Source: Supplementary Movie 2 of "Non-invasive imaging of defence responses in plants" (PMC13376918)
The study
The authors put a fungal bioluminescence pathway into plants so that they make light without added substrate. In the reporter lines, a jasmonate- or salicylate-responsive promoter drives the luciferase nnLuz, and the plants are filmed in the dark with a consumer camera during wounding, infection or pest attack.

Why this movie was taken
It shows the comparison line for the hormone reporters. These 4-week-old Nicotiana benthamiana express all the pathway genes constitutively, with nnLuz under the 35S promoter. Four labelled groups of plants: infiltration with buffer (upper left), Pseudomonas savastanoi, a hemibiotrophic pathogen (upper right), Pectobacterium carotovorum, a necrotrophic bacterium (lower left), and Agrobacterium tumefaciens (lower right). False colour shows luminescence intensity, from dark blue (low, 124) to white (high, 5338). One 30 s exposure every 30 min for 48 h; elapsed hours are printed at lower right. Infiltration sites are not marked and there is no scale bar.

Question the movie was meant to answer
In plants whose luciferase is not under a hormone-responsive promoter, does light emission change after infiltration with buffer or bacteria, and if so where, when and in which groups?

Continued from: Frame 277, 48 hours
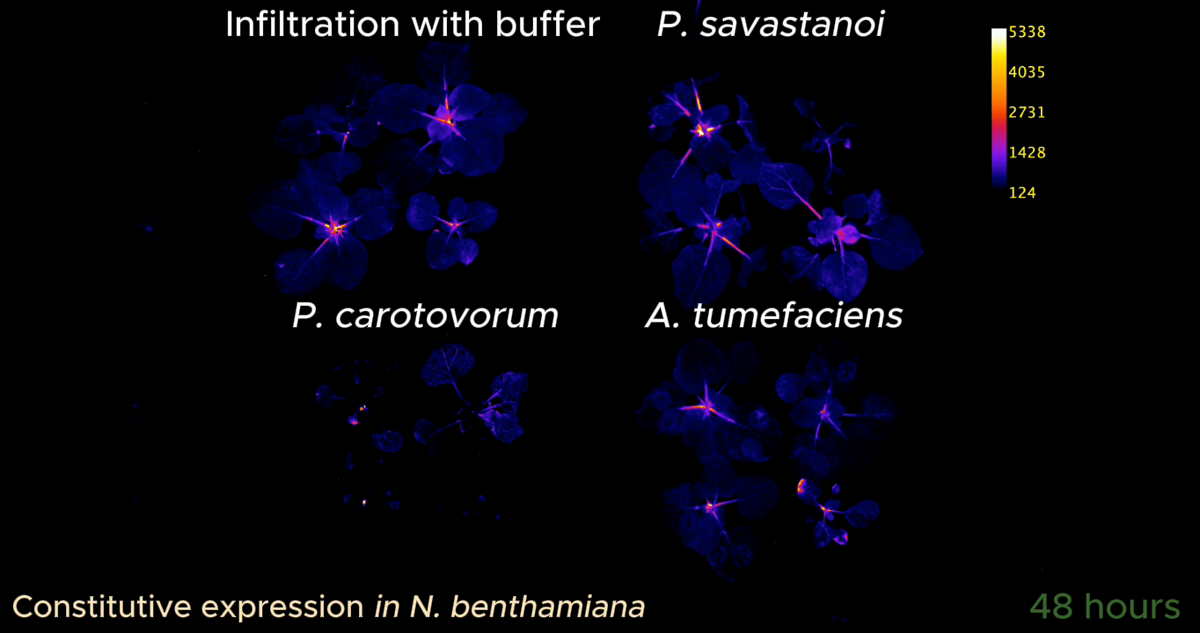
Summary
These *N. benthamiana* plants turn caffeic acid from phenylpropanoid metabolism into light. With nnLuz under 35S, glow should mainly report precursor supply, energy, oxygen and living tissue. Apices, petioles and main veins outshine blades throughout. All groups lose about a third of their light within the first hour, and probable infiltration sites re-brighten by 2.5 hours, including some with buffer. *P. savastanoi* sites darken from about 5 hours, starting as halos, and most *P. carotovorum* sites from about 7.5 hours, probably through host-cell death or metabolic collapse. *P. carotovorum* lesions spread from about 12.5 hours and destroy blades, probably by enzymatic maceration, while some uninfiltrated leaves brighten beyond the buffer plants. *P. savastanoi* lesions stay discrete longer before blades shrivel around 20-25 hours. Beneath this, buffer and *Agrobacterium* plants rise to a crest just before 15 hours, fall about fivefold, recover partly to a smaller crest just before 40 hours, then fade, perhaps under circadian control. Some *P. carotovorum* leaves flare between about 20 and 35 hours before fading or collapsing; by 48 hours two plants keep only bright points. The printed clock advances in coarse steps, so times are good to about 2.5 hours.

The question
Yes: light changes in every group without a hormone-responsive promoter driving nnLuz. Buffer plants show early fading, small local spots and a large whole-plant wave (0, 2.5, 15, 22.5, 40 hours), so the constitutive line is no flat baseline. *Agrobacterium* plants follow the same wave, with diffuse, longer-lasting site glow that turns to dim-centred rings on one leaf from about 25 hours, and no collapse. *P. savastanoi* and *P. carotovorum* add paired dark zones by 10 hours, then blade loss (15-25 hours); *P. carotovorum* adds extra distal brightening (15 hours), bursts (about 20-35 hours) and near-extinction (48 hours). The answer is clear for local loss and for the shared wave, but partial for causes: there are few, unequal plants, no marked sites, no uninfiltrated or pre-infiltration control, apices are saturated, and leaves move and cover each other.

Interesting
1. *P. carotovorum* blades flare between their veins, then collapse (25-35 hours). Failing cells may release stored phenolics onto active enzymes, or mount a last stress response. The sequence is clearest in one plant's two blades; folding or movement contributes in others, and the cause is uncertain. Tests: flattened leaves, a viability dye, caffeic acid and hispidin measurements, nnLuz protein, and purified pectinase.

2. Some uninfiltrated leaves of *P. carotovorum* plants brighten about 1.7-fold around 15 hours, against at most about 1.3-fold in comparable buffer leaves. Damage signals may raise phenylpropanoid flux at a distance. I am moderately sure of the excess, less of the cause, since 35S may respond and plants differ. Tests: jasmonate-insensitive plants, nnLuz and PAL transcripts, and bacterial counts in distal leaves.

3. Buffer, *Agrobacterium* and partly *P. savastanoi* plants crest twice in darkness, about 25 hours apart. The clock may gate precursor supply. The same 35S line wounded with needles, without bacteria (Supplementary Movie 4), also crests roughly daily, near 17, 39, 62 and 89 hours, which strengthens this. Against it, 35S-driven luciferase in detached petunia flowers lacked the day-night peak [PMC7164954]. Tests: shifted entrainment, clock mutants and caffeic acid feeding.

